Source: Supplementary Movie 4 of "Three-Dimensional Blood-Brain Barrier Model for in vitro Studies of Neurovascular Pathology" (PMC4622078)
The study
The authors line compartments of a microfluidic chip with endothelial cells to model the blood-brain barrier, and test how the layer handles dyes, white blood cells, inflammatory signals and ischemia-like stress. The main model uses rat brain endothelial cells (RBE4).

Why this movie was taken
It is a comparison experiment in which the endothelial layer is made of HUVEC (human umbilical vein endothelial cells) instead. Endothelial membranes are labelled red (PKH26) and their nuclei blue (Hoechst 33342). Human neutrophils (label NF), isolated from blood, are green (PKH2 membrane dye) and were loaded into the endothelial compartment. The chemoattractant IL-8 (100 nM in the methods) was added to the opposite compartment beforehand. Single panel: endothelial compartment at the top, narrow gel-filled migration channels running down, IL8 label at the bottom. The printed clock runs from 12 to 28 min over 9 frames, so about 2 min apart. The scale bar has no printed length; the main figures use 50 µm, so its value here is unsure.

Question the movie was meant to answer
How do neutrophils behave at a HUVEC layer when IL-8 is on the other side?

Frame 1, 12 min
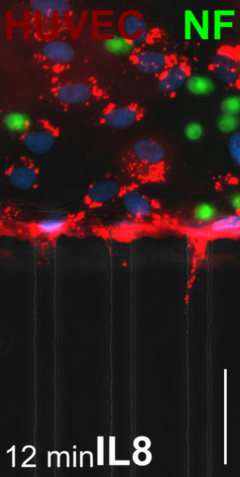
Human neutrophils have settled among HUVEC that line the compartment floor and the side wall facing the gel, and none has entered a migration channel yet. In a vessel, endothelium restricts leukocyte exit until inflammatory cues prompt neutrophils to adhere, flatten, crawl and squeeze between or through the cells. IL-8 normally drives this through CXCR1 and CXCR2, which activate integrins and polarize actin. Here it should be diffusing up through the gel, so the test is whether neutrophils sense it across the HUVEC layer, and whether that layer lets them pass.

At 12 min, about eight PKH2-labelled neutrophils are visible. Most are round and smooth-edged, without an obvious leading front, so they are probably still weakly polarized; a few look oval, which could be early spreading or motion. One or two already lie next to the wall, but a single frame cannot show whether they migrated there.

The HUVEC nuclei are oval and well spaced, and PKH26 sits mostly in perinuclear clumps, probably endocytosed membrane. The dye therefore does not trace the junctions, and dark areas need not be gaps. Along the wall, seen edge-on, PKH26 forms a nearly continuous band over the channel mouths. HUVEC material reaches far into one channel, probably as a cell process, and forms a shorter plug in another. The HUVEC picture overlaps the solid chip edge by about one neutrophil diameter, so neutrophils near the wall are really closer to the lining than they appear.

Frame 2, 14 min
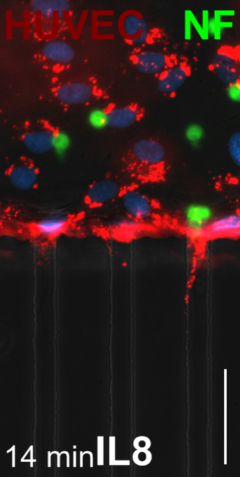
Neutrophils are beginning to polarize, and one has already started into a channel mouth. At the mouth holding the long HUVEC process, the neutrophil on the wall has become broad and lobed, either because it has spread or because a neighbour has joined it. It also sends a fainter, tapered front toward IL-8. Measured against the chip itself, that front lies about one cell diameter inside the mouth, so invasion has begun although no whole cell has crossed. Its direction and narrow shape suggest an actin-driven leading edge probing the lining.

One neutrophil in the open area has stayed where it was, so it is probably attached, and has put out a faint extension toward the gel. Another open-area cell has a similar one. Either could be a leading edge or a trailing uropod. The remaining neutrophils have moved too far in two minutes to match, and some may have been carried by fluid rather than crawled.

The HUVEC picture is the same one shown at 12 min, so it cannot report whether the endothelium moved or opened.

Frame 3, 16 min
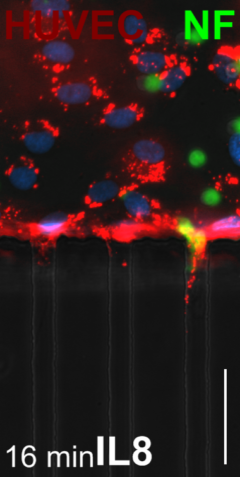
Neutrophils are breaching the endothelial lining at the channel mouth that HUVEC material extends into. The lobed mass that sat on the wall has become two elongated bodies, one within the PKH26 band and one in the mouth, with a thin PKH2 streak running beside the endothelial process toward IL-8. This favours two neutrophils rather than one spread cell. The front now reaches nearly two cell diameters past the chip edge, deeper than at 14 min. Such stretching suggests actin-driven squeezing along a shared path, perhaps a weak junction or local gap. The overlapping dyes cannot show whether they pass between, through or alongside HUVEC.

In the open area, the neutrophil that had a tapered extension has hardly moved relative to the chip and has rounded up. It probably withdrew its extension while staying attached, so probing need not lead to migration. The whole chip jumped by more than a cell diameter in this interval, which gives a false impression that this cell advanced. Other round neutrophils have been replaced or have moved too far to match.

The HUVEC picture is still the repeated one, so any opening in the layer would go unseen.

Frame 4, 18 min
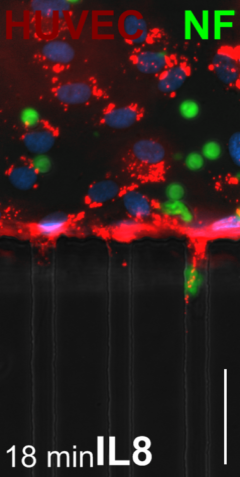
At least one neutrophil has now cleared the endothelial band and is inside the migration channel, the movie's first clear crossing. It lies about two cell diameters beyond the mouth, stretched beside the beaded HUVEC process and one side wall of the channel, either of which could serve as a track. Two minutes for that distance fits active crawling, probably actin-driven and guided by IL-8.

Almost no PKH2 remains in the band behind it, so no neutrophil body is left in the opening. Whether HUVEC closed around the passage cannot be judged, because the endothelial picture is the same one shown since 12 min. Of the two bodies that seemed to be entering, only one can be placed in the channel. The other may have backed out, or they may have been one cell after all.

On the luminal side, an irregular, flattened neutrophil tapers toward the same mouth with a round one close behind, suggesting shared interest in this exit; the flattened one may be the cell that backed out. In the open area, the neutrophil that rounded up at 16 min appears to hold its place, while several others are new to the field, so attachment varies from cell to cell.

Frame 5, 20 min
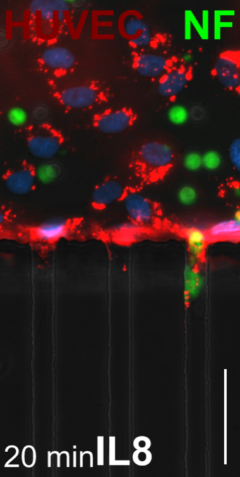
A second neutrophil is now crossing at the same mouth. The flattened, tapered cell is gone from the luminal side, and a compact PKH2-bright body sits within the endothelial band with a thin strand below it reaching toward the first cell, most simply the same cell squeezing through. Neutrophils on TNF-treated HUVEC also follow one another through one exit site (PMC8437435), so a loosened junction is plausible here. The lead neutrophil's body has not advanced, but it has put a thin front along the channel side wall. Confinement or adhesion may be holding the body back.

The HUVEC have been imaged afresh and are locally reshaped. The plug at this mouth is thinner and pushed to one side, with a small dark spot where the second neutrophil's body lies, and the beads of the process are spread around the leader. Neutrophils probably displaced this material. The band otherwise still spans the mouths, and several HUVEC nuclei have shifted slightly in different directions.

The round neutrophil behind did not follow and has backed off by about one cell diameter. Others in the open area remain round, and some have a transmitted-light ring displaced sideways, probably because they drifted between exposures. That suggests weak attachment.

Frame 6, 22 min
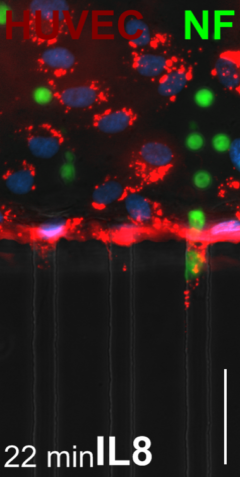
Transmigration at the shared mouth has paused. Measured against the chip, the second neutrophil's body remains at the opening and the lead neutrophil remains about two and a half cell diameters inside the channel, each within a few tenths of a cell diameter of its place at 20 min. Both appear to have slipped back toward the lumen only because the chip and neutrophils jumped together under a HUVEC picture carried over from 20 min. The strand between the two cells is fainter, and the leader keeps its thin front along the side wall. A lead cell that holds its ground for four minutes after clearing the lining is probably limited by adhesion or confinement rather than by the endothelium itself.

In the open area, several round neutrophils have shifted sideways along the wall by up to about one and a half cell diameters, with almost no net movement toward or away from the gel. At least one stayed in place. Unequal sideways movement points to fluid carrying weakly attached cells along the compartment, not chemotaxis.

The state of the endothelial band cannot be followed in this interval, because it was not imaged anew.

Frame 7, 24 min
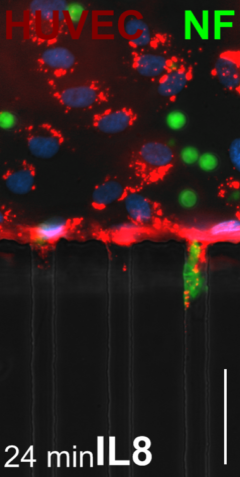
The second neutrophil is passing the mouth and has probably almost completed its crossing. Its compact body at the opening has become a narrow, elongated one just beneath the endothelial band, and it now touches the leader, so PKH2 runs unbroken from the mouth to near the tip of the HUVEC process. Two neutrophils in single file explain this best, although their boundary is unclear. The narrowing fits a cell squeezing through a tight opening, probably by actomyosin contraction. The leader's body has still not moved relative to the chip, and its thin front along the side wall has extended by only a fraction of a cell diameter. The follower has therefore caught up with a stalled leader.

In the open area, several round neutrophils have shifted back along the wall, opposite to the last interval and by unequal amounts, while at least one stayed nearly in place. This sideways to-and-fro movement fits fluid carrying unattached cells along the compartment. It runs across the channel axis, so it gives no sign of a pressure pushing cells through the mouth.

Faint PKH2 has also appeared at another channel mouth, the one holding the short HUVEC plug, possibly a neutrophil arriving there, but none has crossed.

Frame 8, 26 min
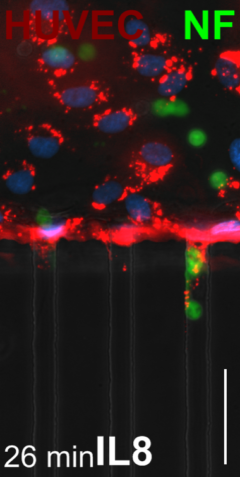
The leading neutrophil has started to run, and two neutrophils are now separately visible in the migration channel, which confirms the second crossing inferred at 24 min. After holding still since 18 min, the leader has advanced about three cell diameters in two minutes, roughly 13 µm/min if the scale bar is 50 µm. Healthy human neutrophils in a chemoattractant gradient averaged 18 µm/min in similar channels (PMC2912851), so this pace fits active crawling. The leader is compact and round, joined to the follower by a thin PKH2 strand along the side wall. The follower has moved about two diameters to where the leader had waited. The dimmer cell stays in front throughout, which favours single file over overtaking.

At the mouth with the short HUVEC plug, a third neutrophil has begun to enter. Its body remains at the opening, but a faint PKH2 streak already runs along the side wall inside the channel, some two to three cell diameters deep. It probably extends a thin front before its body follows.

Most open-area neutrophils cannot be matched confidently; one keeps nearly the same place. One two-lobed signal could be touching cells or one cell moving during exposure, and displaced transmitted-light rings show that some are drifting.

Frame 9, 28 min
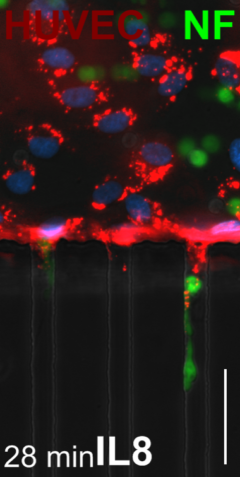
The leading neutrophil keeps running toward IL-8. Its body has moved a further two to two and a half cell diameters and its front about three, roughly 10 µm/min if the bar is 50 µm. It is now elongated, with a thick front and a long, thin rear, which fits actin pushing forward while the rear lags, probably still adherent. The rear strand is almost interrupted halfway, so its upper part could instead be a protrusion of the follower. The trailing neutrophil has rounded up without advancing, so pressure along the channel does not easily explain the leader's run. The leader is well beyond the tip of the HUVEC process, so it no longer needs that track, if it ever did.

The third neutrophil is partway through its crossing at the mouth with the short HUVEC plug. PKH2 still fills the opening and continues as a brighter, longer streak inside the channel. The shared exit is therefore not unique, but both mouths in use hold HUVEC material, while the middle channel, nearly free of it, remains empty.

Most luminal neutrophils remain round, several blurred above the floor and probably unattached. Passage is selective, but IL-8 dependence needs a control without IL-8, and the HUVEC picture dates from 20 min, so it cannot report damage now.

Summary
HUVEC line the compartment and form a PKH26-labelled band over the gel channels. Neutrophils must cross it to follow IL-8, which from other work acts through CXCR1/2 to polarize actin and activate integrins. At 12 min the neutrophils were mostly round and none was in a channel. By 14 min a tapered front had entered the mouth holding a long HUVEC process, and at 16 min neutrophils stretched through the band there. One was clearly inside the channel by 18 min. A second entered the opening at 20 min, and both then held position through 22 min. The second squeezed past the mouth at 24 min and caught up with the stalled leader. By 26 min the leader had run about three cell diameters, and it moved over two more by 28 min, polarized with a thin rear. A third neutrophil extended into another channel from 26 min and was partway through at 28 min. Most luminal neutrophils stayed round. Some drifted sideways along the wall, while one kept nearly the same place.

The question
Neutrophils cross the HUVEC layer toward the IL-8 side, but few do so and only at certain mouths. They squeeze through, pause, then migrate as polarized cells in the channel. The movie answers the question partly. Frames at 14 to 18 min show the first crossing, 20 to 26 min the second, and 26 to 28 min a third in progress. The companion movies help: without endothelium, several neutrophils per frame crawl along the channels toward IL-8, while none was detected in the channels beyond rat RBE4 layers over 120 min. The movie cannot show that IL-8 is the cause, because there is no IL-8-free or uniform-IL-8 control. HUVEC were shown in only two pictures, one repeated from 12 to 18 min and one from 20 to 28 min, so opening, closing or damage of the layer cannot be followed. Nor can the movie reveal the route through the layer or how typical this field is.

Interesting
First, both mouths that neutrophils entered hold HUVEC material, and the nearly empty middle mouth was not used. Such material may mark weak junctions or serve as a track. On TNF-treated HUVEC, junctional protrusions act as exit sites that later neutrophils reuse (PMC8437435). Three mouths are too few to decide. Live VE-cadherin labelling and many mouths, with and without processes, would test this.

Second, the leader cleared the lining by 18 min, held still until 24 min, then ran at roughly 10 to 13 µm/min if the bar is 50 µm. It started after the second cell reached it, so contact or a signal between neutrophils may have released it, but this is one event. Adhesion or confinement may have held it. Faster imaging with integrin blockade, and many leader-follower pairs, would separate these. I am confident of the pause and run, less of their cause.

Third, between the two HUVEC pictures the plug at the shared mouth became thinner and shifted aside, with a dark spot where a neutrophil lay, while the rest of the band kept its form. Neutrophils probably displaced it locally. Spontaneous HUVEC movement is an alternative, since nuclei also shifted slightly. Imaging HUVEC at every time point with a junction marker would test whether this opening is made by neutrophils and later closes.

